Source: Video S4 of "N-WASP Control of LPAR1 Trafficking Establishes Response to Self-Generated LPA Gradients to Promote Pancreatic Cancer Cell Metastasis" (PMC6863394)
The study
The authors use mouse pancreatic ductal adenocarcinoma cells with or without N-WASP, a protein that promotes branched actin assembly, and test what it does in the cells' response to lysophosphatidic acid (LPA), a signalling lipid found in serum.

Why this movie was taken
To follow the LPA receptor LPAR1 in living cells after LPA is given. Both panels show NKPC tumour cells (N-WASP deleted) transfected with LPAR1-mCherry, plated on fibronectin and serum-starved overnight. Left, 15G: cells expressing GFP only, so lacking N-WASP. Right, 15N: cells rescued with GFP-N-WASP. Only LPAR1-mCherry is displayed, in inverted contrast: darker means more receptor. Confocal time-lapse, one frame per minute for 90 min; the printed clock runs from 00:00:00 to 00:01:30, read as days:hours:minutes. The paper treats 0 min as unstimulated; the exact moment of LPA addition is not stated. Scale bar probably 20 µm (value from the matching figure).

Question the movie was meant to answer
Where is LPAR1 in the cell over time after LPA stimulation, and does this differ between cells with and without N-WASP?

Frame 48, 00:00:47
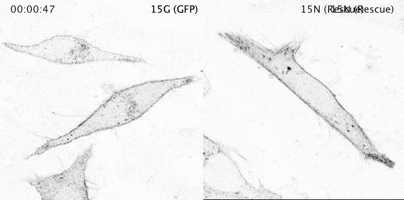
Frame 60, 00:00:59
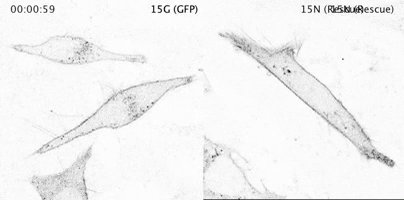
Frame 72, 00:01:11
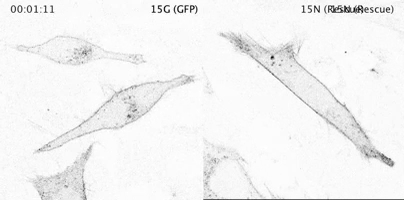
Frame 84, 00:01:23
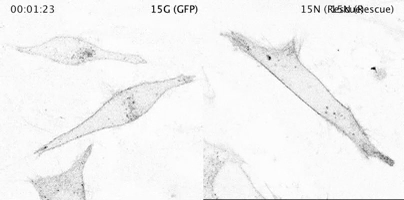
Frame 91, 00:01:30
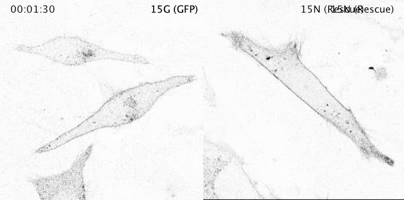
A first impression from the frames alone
One null cell concentrates LPAR1 in a compact juxtanuclear patch while its outline fades. Seen: the loose central cluster tightens from about 00:01:06 and is most compact at 00:01:30. The patch is about as dense as at the start, while the outline falls to about 40%. Uniform bleaching would dim both. Inference: receptor may be held in a recycling compartment or the trans-Golgi when N-WASP is absent. Cell rounding or focus drift could also bring more of the compartment into the plane. The main null cell does not do this.

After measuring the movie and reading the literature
Receptor vesicles regather beside the nucleus
In one of three visible tumour cells lacking N-WASP, vesicles carrying a lipid receptor that had spread out beside the nucleus pull into a tight patch during the last 25 minutes while the cell outline keeps fading; the paper's own figure shows this same cell doing it, and nothing measured here ties it to the missing protein.

No test here can link this event to N-WASP: there are no z-stacks, compartment markers, unstimulated cells or bleach control, and it is clear in only one of three visible null cells.

After LPA, its receptor LPAR1 leaves the surface and enters internal vesicles. The first reader saw a patch beside the presumed nucleus of the smaller null cell tighten late while the outline faded. The pixels agree. The outline falls to about 35% of its start, while the patch peak goes 59, 41, 59 at frames 2, 67 and 90. From frames 64-68 to 87-91 the patch radius shrinks from 8.8 to 6.6 pixels and the area holding half its excess signal nearly halves. Saturation and repeated frames are not responsible.

The summed perinuclear signal does not rise. Across 36 choices of mask, window and threshold it changed by 0.89 to 1.00, while the radius fell in 35 and stayed level in one. The receptor is moving inward, not newly arriving. One other excess measure did rise, and bleaching could hide a small gain. The outline's width is unchanged, which argues against defocus, but vertical movement of vesicles into the plane remains possible (about 25%).

The patch also existed earlier. It was compact around frames 37-41, loosened around 47-68, and regathered. Whether it was equally compact at frame 1 depends on the measure: by central density yes, by a wide window no. Most of its relative enrichment over the movie is loss elsewhere in the cell.

Regathering of a juxtanuclear vesicle pool is the best reading (about 60%); which compartment is untested. A trap caused by missing N-WASP is weakly supported. The main null cell tightens only faintly and the one whole rescued cell does not. But juxtanuclear LPAR1 appears in rescued cells in Figure 3E and 4G and in a rescued neighbour here. In null cells LPAR1 overlaps Rab11 less at two hours and is degraded faster, against retention in Rab11 endosomes.

Figure 3A already pictures the event: its dashed insets are this cell's patch, loose at 60 and compact at 90 minutes. The text notes perinuclear endosomes only before stimulation and quantifies only the membrane. Movement of this receptor to juxtanuclear endosomes by 15-30 minutes of LPA was shown in HEK cells (PMC3493537). Only the late spread-and-regather timing in one cell is left unreported.

The two other movies opened do not image LPAR1, so repetition is untested. The observation is real, pictured in the source, and ordinarily explained.

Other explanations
1. Focus, cell-shape change or vertical vesicle movement (about 25%). For: one plane; a check's excess rose. Against: half-width 16.4 to 16.0 px, outline FWHM 1.98 to 1.96 px, summed excess does not rise in any of 36 settings. Vertical gathering is not excluded.
2. N-WASP loss holds receptor in a recycling compartment or TGN, the reader's inference (under 10% as a specific cause). For: recycling is reduced in null cells (Fig 3C). Against: LPAR1-Rab11 overlap is LOWER in null cells at 2 h (Fig 3F) and degradation is higher (Fig 3D); juxtanuclear clusters occur in rescued cells; only 1 of 3 null cells here is clear. TGN untested.
3. Late endosome/lysosome clustering before degradation: a version of the best explanation. For: Rab7 overlap slightly higher at 30 min without N-WASP (Fig S4c). Against: equal at 2 h (Fig 3F). Untested here.
4. New LPAR1-mCherry in the Golgi replacing bleached receptor: could sustain a patch as total falls, but alone does not predict spread and regathering. Untested.
5. Uniform bleaching or display scaling: cannot produce the shape change; contributes an unknown share of the outline fall.

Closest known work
PMC6863394 (source, opened): same cell and event pictured in Fig 3A; the tightening is neither measured nor discussed.
PMC3493537 (opened passages), the nearest other paper: in HEK cells surface-labelled LPA1 moves from peripheral APPL vesicles to EEA1 endosomes in the juxtanuclear region by 15-30 min of LPA, and it cites juxtanuclear recycling endosomes as a later stop. Same: receptor, ligand, juxtanuclear gathering. Differs: fixed cells, surface-labelled pool, N-WASP untouched, earlier time. Left as new: only the late spread-and-regather timing in 1 cell.
PMC4855144 (abstract only, not opened): N-WASP and Golgi shape; relevant only if the patch is Golgi.
PMC4720441 (abstract only, not opened): another GPCR accumulating in perinuclear recycling endosomes without arrestin; different receptor and cause.

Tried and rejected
Display scaling, saturation, repeated frames: rejected. Net arrival after frame 67: not supported in 36 of 36 settings, though a check's adaptive-threshold excess rose. Defocus: outline width unchanged. The automatic patch finder jumped location in the main null and rescued cells, so fixed boxes were used; the upper rescued box partly left the cell, so its radius is not used. Rescued neighbour: box peak 53.5 (frames 37-41), 69.8 (52-56), 43.5 (87-91), mean rising 7.8 to 20.7; the cell moves and is cut by the frame, so this shows presence of perinuclear puncta but not tightening. Third null cell: local peak 74, 47, 60, 58 in a fixed box, unscorable because it is cut by the frame. Literature searches found nothing closer.

